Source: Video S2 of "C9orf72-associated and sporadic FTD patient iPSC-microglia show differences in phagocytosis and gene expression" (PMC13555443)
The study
The authors make microglia from induced pluripotent stem cells of healthy people and of patients with behavioural variant frontotemporal dementia, either sporadic or carrying the C9orf72 repeat expansion, and compare their pathology, function and gene expression.

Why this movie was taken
It is one of 16 videos of a phagocytosis assay, covering different donor lines with or without 24 h in serum-free medium beforehand. Cultured microglia are put in serum-free medium with zymosan-coupled, pH-sensitive fluorescent (pHrodo) particles at 62.5 µg/ml. Single panel: brightfield (grey) overlaid with the particles' fluorescence (red/orange), which depends on the acidity around them. IncuCyte S3, 20x objective, one image every 30 min; the printed clock runs from 0 h to 7 h. Field 0.53 × 0.40 mm; scale bar 200 µm.

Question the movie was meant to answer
Do these microglia take up the particles, over what time, and does cell appearance change meanwhile?

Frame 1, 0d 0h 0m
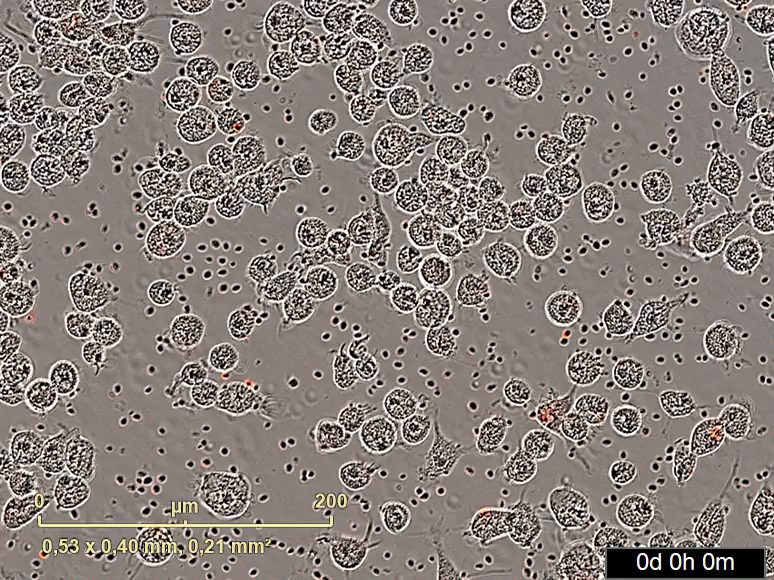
These human iPSC-derived microglia are the brain's resident phagocytes grown in a dish, and zymosan, fragments of yeast cell wall, is their prey. In macrophages and microglia generally, β-glucan on zymosan engages Dectin-1, with TLR2 and complement receptor 3 contributing. Actin then pushes membrane around the particle, and the sealed phagosome acidifies through the V-ATPase and fusion with lysosomes. Because pHrodo brightens as pH falls, the assay reports delivery into acidic compartments rather than binding alone, and a defect in either engulfment or acidification would dim it.

At the first time point the population has barely begun. Most particles, each a few micrometres across, lie free and dark between the cells, as expected near neutral pH, while others already touch cell margins. A handful of cells carry pHrodo signal, so some uptake probably began between particle addition and this image; a few extracellular particles glow faintly too, so weak signal alone does not prove ingestion. Most microglia are round and granular, singly or in clusters, and a minority are spread or elongated with tapering processes or thin, ruffle-like edges. The rounding may reflect loose adhesion, medium change or serum deprivation; this frame cannot separate these.

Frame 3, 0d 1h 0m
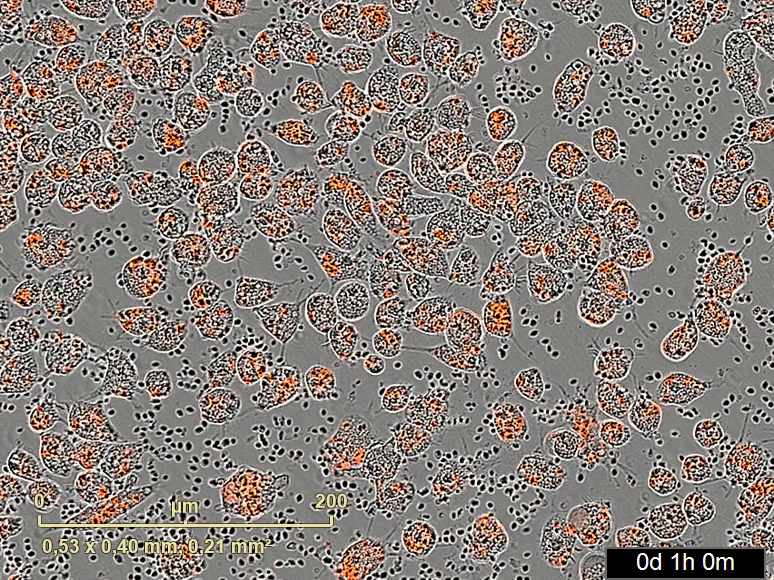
The microglia have gone from first contact to broad engulfment and acidification. Within 30 minutes many cells contain pHrodo-bright patches, and by 1 h most do, while free particles beside them stay dark. That contrast points to acidic phagosomes rather than a general rise in particle fluorescence. The speed fits other macrophages, where phagosomes acidify within minutes of sealing. The patches often occupy one part of a cell, probably phagosomes grouped together or at different stages of maturation. A few cells remain dark, so uptake is uneven.

More free particles lie among the cells than at the start, probably because zymosan is still settling; supply is therefore rising along with ingestion, and local clearance cannot be judged yet. Rounded cells fill too, so their initial shape did not mean they were dead or inactive. Many cells now bear fine, filopodium-like spikes, and more are elongated or angular, consistent with actin-driven adhesion and probing, though recovery from handling could contribute.

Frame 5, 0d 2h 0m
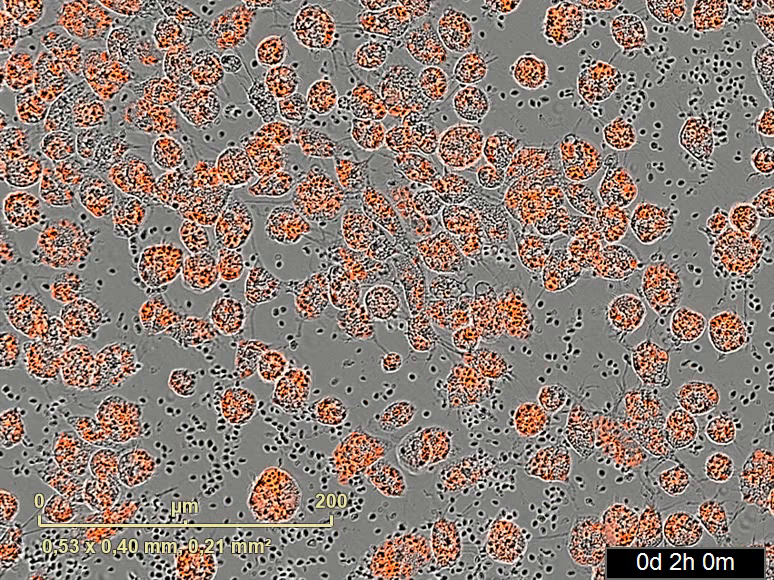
The microglia are now loading acidic phagosomes across nearly the whole population. Most of the visible gain comes by 1.5 h; over the next half hour pHrodo signal mainly spreads, from patches on one side of a cell to many spots through its body. Continued uptake around the margin, phagosomes maturing at different times and their transport along microtubules could all produce this, and the overlay cannot separate them. Some cells stay dimmer, perhaps because they met fewer particles or engulf or acidify more slowly.

Particles between the cells remain dark and have thinned in several gaps beside the cell clusters, while they still lie densely where cells are sparse. This pattern suggests that ingestion is beginning to outpace settling locally. Microglia also shift position and regroup, and many keep fine spikes, some reaching toward or touching particles, so active searching probably adds to chance contact. Most loaded cells stay rounded and intact, with no widespread lysis visible.

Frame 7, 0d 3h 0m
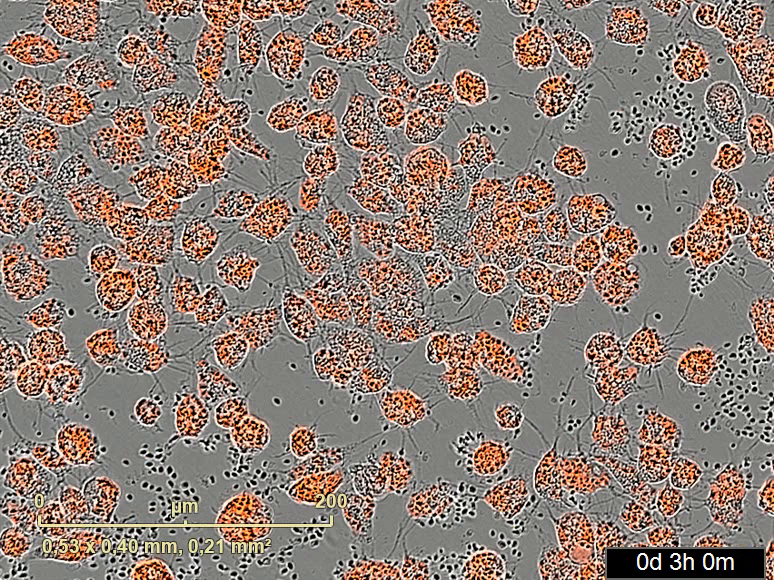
The microglia are now clearing their surroundings, steadily through the hour. Free zymosan falls by roughly a quarter in each half-hour, and by 3 h many gaps are nearly bare, with the remaining dark particles concentrated in patches, some crowded around single cells. Meanwhile many cells lengthen fine processes, some to tens of micrometres, into the cleared spaces. In microglia fed myelin debris, filopodia extend and then retract to draw it in, through actin remodelling and actomyosin contraction (PMC6427835); that could explain both the clearing and the crowding here, although fluid movement could also gather loose particles.

pHrodo signal, by contrast, stays at the level reached by 2 h. The plateau begins while prey is still plentiful, so shortage alone does not explain it. Newly collected particles may be bound but not yet acidified, phagosomes may be filling, or new signal may overlap cargo already lit.

One large, granular cell near the field edge stays almost dark beside prey, with only a faint haze at one end, suggesting poor uptake or acidification. The central cells also merge into a broader, flatter-looking group with blurred borders, consistent with spreading or overlap rather than proven fusion.

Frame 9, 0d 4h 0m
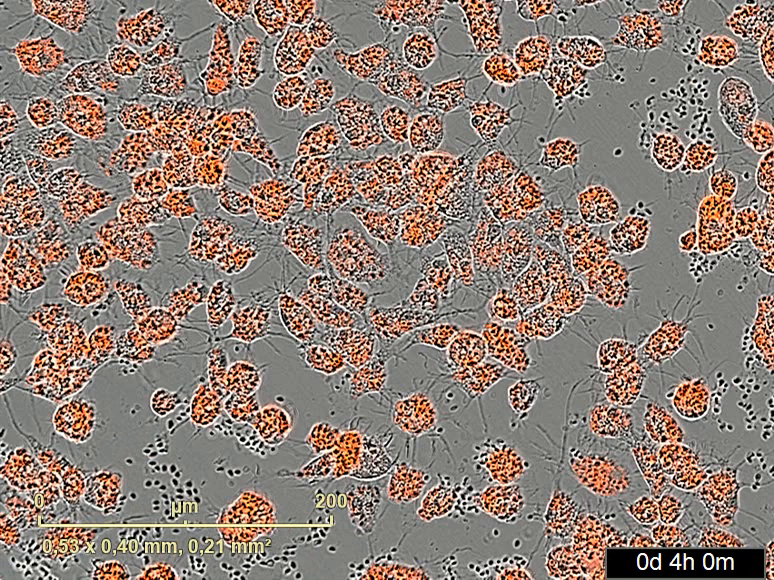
The microglia are now redistributing more than they are gaining acidic cargo. Overall pHrodo signal hardly rises above the level held since 2 h, although free prey remains and keeps thinning. Filled phagosomes, slower uptake or falling local supply could each limit it, and a steady signal does not prove that engulfment has stopped.

Loaded cells remain motile, so a heavy phagosome load has not immobilised them. At the prey patch near the field edge, one cell reaches a single process about 35 µm into the particles, and a second loaded cell travels roughly 20 µm along the patch margin to touch it. The particles around them thin out, which is consistent with active searching and capture, though drift could contribute. Particles also pack against the margins of some clusters elsewhere.

The broad central group opens into separately outlined cells with bare gaps between them, which favours reversible spreading and overlap over fusion for most of it. Fine processes bridge many gaps, probably as actin-rich probes or as tethers left behind moving cells.

The large granular cell beside this patch begins to gain signal, faint and diffuse at one end, while the field average is flat. It is therefore slow to load rather than unable to.

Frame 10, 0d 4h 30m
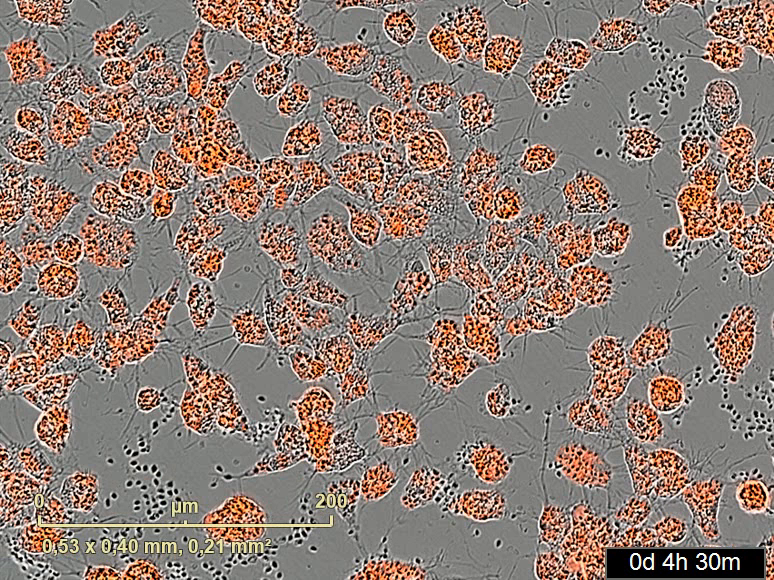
The microglia are still reorganising around a nearly steady acidic load. pHrodo signal changes little, so the plateau that began at about 2 h holds, while free zymosan persists in sparse areas.

Their cytoskeleton remains active. In the central group, one elongated cell rounds into a teardrop with a tapering tail, as when actomyosin contraction draws in a trailing edge. Just below, a round cell and its neighbours gather into one compact mass with indistinct internal borders, which is contact or overlap rather than proven fusion. The pair at the foot of the prey patch separates by roughly 10 µm, and the now spiky partner has particles at its margin, consistent with renewed searching. Between the other partner and the large granular cell, a wedge of particles is packed tightly against their borders. Allowing for a field shift of about 10 µm, many other cells hardly move.

The large granular cell keeps its diffuse signal at the end away from its loaded neighbour, so overlap with that neighbour is not the source. This supports slow loading rather than complete failure.

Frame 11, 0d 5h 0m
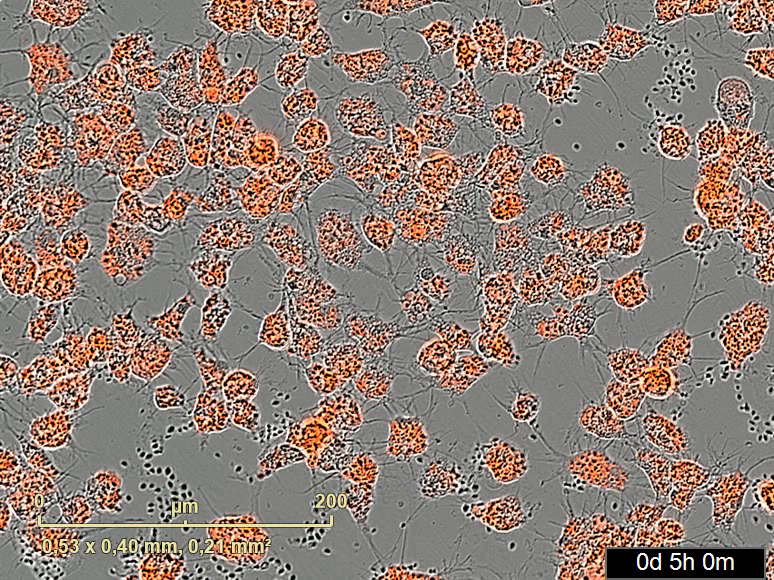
The microglia keep remodelling their contacts while their acidic load stays near its plateau: pHrodo signal changes little overall, and free zymosan persists where cells are sparse.

Contacts are being both broken and made. In a V-shaped group, one elongated arm comes away as a separate angular cell and its neighbours round up. A joined pair nearby resolves into two cells, and the compact mass that formed half an hour ago now shows several outlined cells, supporting contact over fusion. A bright, round cell instead moves roughly 15 µm into a neighbouring cluster. Actomyosin contraction and adhesion turnover probably drive these changes; fine processes still span the gaps.

The spiky cell beside the prey patch rounds and returns toward its neighbours, still with particles against its margin, so it has not cleared what it reached. Beside the large granular cell, loaded cells crowd together and one moves over the wedge of packed particles, which is no longer visible; engulfment and simple covering both fit. The granular cell's diffuse signal deepens slightly at its free end, favouring slow loading. No widespread lysis is visible.

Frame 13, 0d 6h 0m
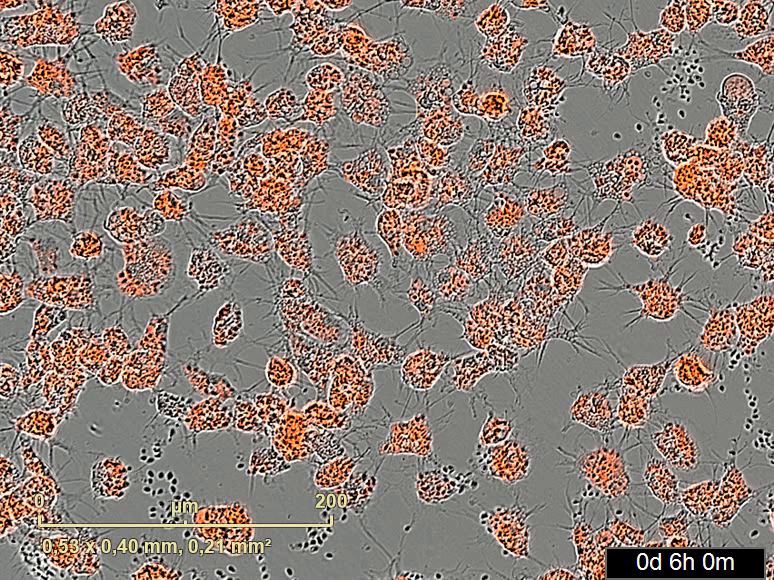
The microglia are regrouping and changing shape while their acidic load stays near its plateau, with little overall change in pHrodo signal. Beside the central group, an isolated, well-loaded cell turns from round to angular within 30 minutes, then star-shaped with stiff radial spikes by 6 h. Actin bundles probably support these spikes, although some could be retraction fibres. Near the opposite edge of the field, a weakly loaded cell does the reverse: it flattens into a thin, nearly granule-free skirt about 40 µm across, with its few acidic phagosomes gathered at the centre. That form is typical of broad lamellipodial spreading, so cells in the same dish take at least two shapes.

The cells of the central group pack into a more compact mass with a fan of processes at its edge, while one cell leaves by about 15 µm. Lower in the field, a small cell travels roughly 25 µm to touch a loaded neighbour, so contacts still form and break.

Beside another cluster, the free zymosan mostly disappears in the second half-hour as cells move over it, through capture or concealment. Prey in emptier areas largely remains, suggesting access limits clearance locally. The large granular cell stays dimmer than its neighbours, though its signal creeps up.

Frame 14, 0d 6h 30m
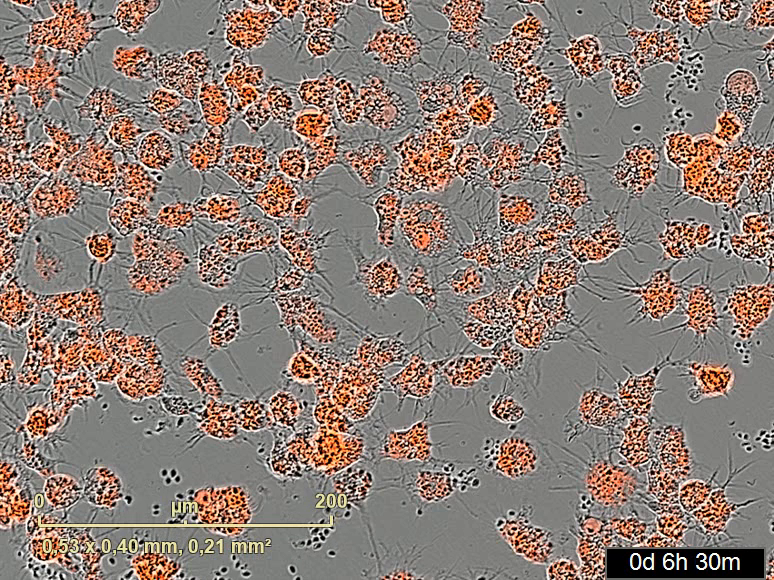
The microglia keep exchanging neighbours while their acidic load holds steady, since overall pHrodo signal barely changes. A crowded mass near the top of the field opens into separately outlined cells, while a round, well-loaded cell moves roughly 15 µm into a cluster lower down. The small cell that had touched a loaded neighbour now sits apart from it, so contact need not be stable. Actomyosin contraction and adhesion turnover probably drive these moves.

The star-shaped cell keeps its spikes, and a loaded cell from the adjacent group moves beside it and becomes spiky too. The radial form therefore persists over this interval and is not unique to one cell. The flattened cell spreads further, to about 55 µm across, while its dim phagosomes stay clustered at the centre.

Free zymosan thins in two open gaps with no cell body over them, while particles collect against two loaded cells. Filopodial capture or drift could explain this; it slightly weakens the earlier idea that limited access preserves prey in open areas. The large granular cell is still dimmer than its neighbours, but its diffuse signal has risen again.

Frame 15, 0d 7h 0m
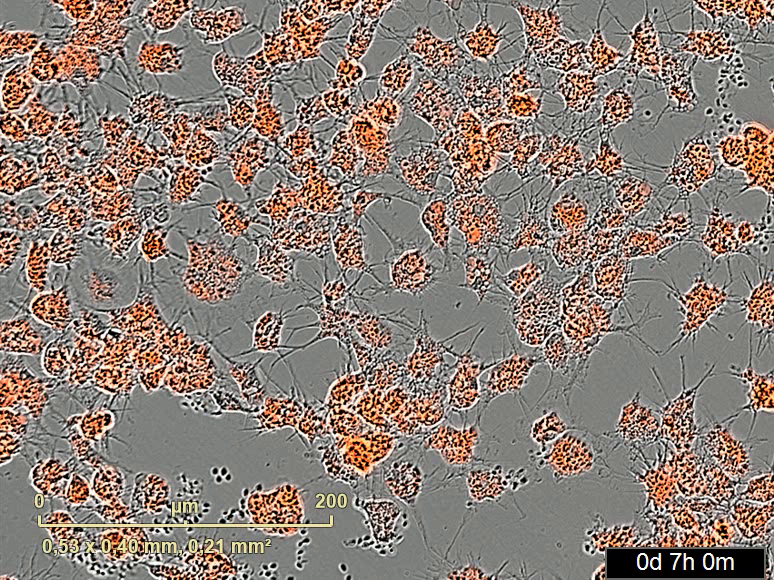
The microglia end the recording still migrating and hunting, with pHrodo signal close to its plateau. After allowing for a field shift of about 35 µm, the small cell in the lower gap moves roughly 15 µm back against its loaded neighbour, where the free zymosan has thinned, through capture or concealment. A weakly loaded, spiky cell now occupies a prey patch that had no obvious cell body over it, with dark particles at its margin. Its origin is unclear, but cells with spare capacity probably still seek prey.

The crowded right-hand part of the central group resolves into a large oval cell and separately outlined neighbours, again favouring overlap over fusion. The two spiky cells move roughly 10 µm apart, keeping their processes. The large granular cell appears to have left the view, so its late loading cannot be followed.

Uptake was therefore rapid and widespread, followed by sustained remodelling without widespread lysis. Without a particle-free control, zymosan's contribution to the shape changes remains unresolved.

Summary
These iPSC-derived microglia ingest zymosan into phagosomes whose acidity lights pHrodo. In phagocytes generally, Dectin-1 and related receptors bind yeast glucan, actin drives engulfment, and the V-ATPase and lysosome fusion acidify the cargo. At 0 h most cells are round and only a handful carry signal. By 1 h most are loaded, while free particles beside them stay dark. About four-fifths of the gain comes by 1.5 h, and from 2 h the overall signal is nearly flat. Free zymosan keeps falling after that: it thins steadily between 2 and 3 h as fine processes lengthen, then more slowly to 7 h, with some left in sparse areas. The cells stay active: they move 10-25 µm in steps, join and leave clusters, and by 5.5-7 h some are star-shaped while at least one flattens to about 55 µm across. Actin and adhesion turnover probably drive this. Crowded masses repeatedly resolve into separate cells, favouring overlap over fusion. No widespread lysis appears.

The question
The movie answers its question partly. Uptake is clear: comparing 0 h with 1 h and 2 h shows signal appearing inside most cells while particles outside remain dark. The time course is also clear, with a steep rise to about 1.5 h and a near plateau from 2 h, though 30-minute sampling misses individual engulfments, and pHrodo combines uptake with acidification. Two sister recordings behave alike, levelling off at about 2.5-3 h. Appearance changes from mostly round (0 h) to spiky and interconnected (3-4.5 h), then star-shaped or flattened in some cells (5.5-7 h). The cause is unresolved: zymosan, serum-free medium and re-adhesion could each contribute, and neither this movie nor those two is a particle-free control. One unconfirmed line cannot show a disease effect.

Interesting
1. Signal stops rising at 2 h while roughly half of the peak free zymosan still lies between the cells; most of that then disappears by 7 h without added signal. Later prey may be bound but not acidified, phagosomes may be full, older cargo may dim as it is digested, or the overlay may not show more. Confidence is moderate for the pattern and low for the cause. A pH-insensitive second label with an outside-only particle stain, plus a fresh batch at 4 h, would separate these.

2. Fine processes spread as gaps clear, and particles gather against cells. Filopodia may reel in prey, but drift or retraction fibres could look similar. The processes are certain, capture is not. Imaging a live actin reporter every few seconds, with and without formin or Arp2/3 inhibitors, would test this.

3. Loading is uneven: one large granular cell is almost dark at 3 h beside prey, then gains faint, diffuse signal at one end, rising about 2.5-fold by 6.5 h before leaving view. It could be a less mature or stressed cell, or one that engulfs or acidifies slowly. Confidence is moderate for the slow rise and low for the cause, from one cell. A pH-insensitive second label plus microglial-marker and viability staining would distinguish these.

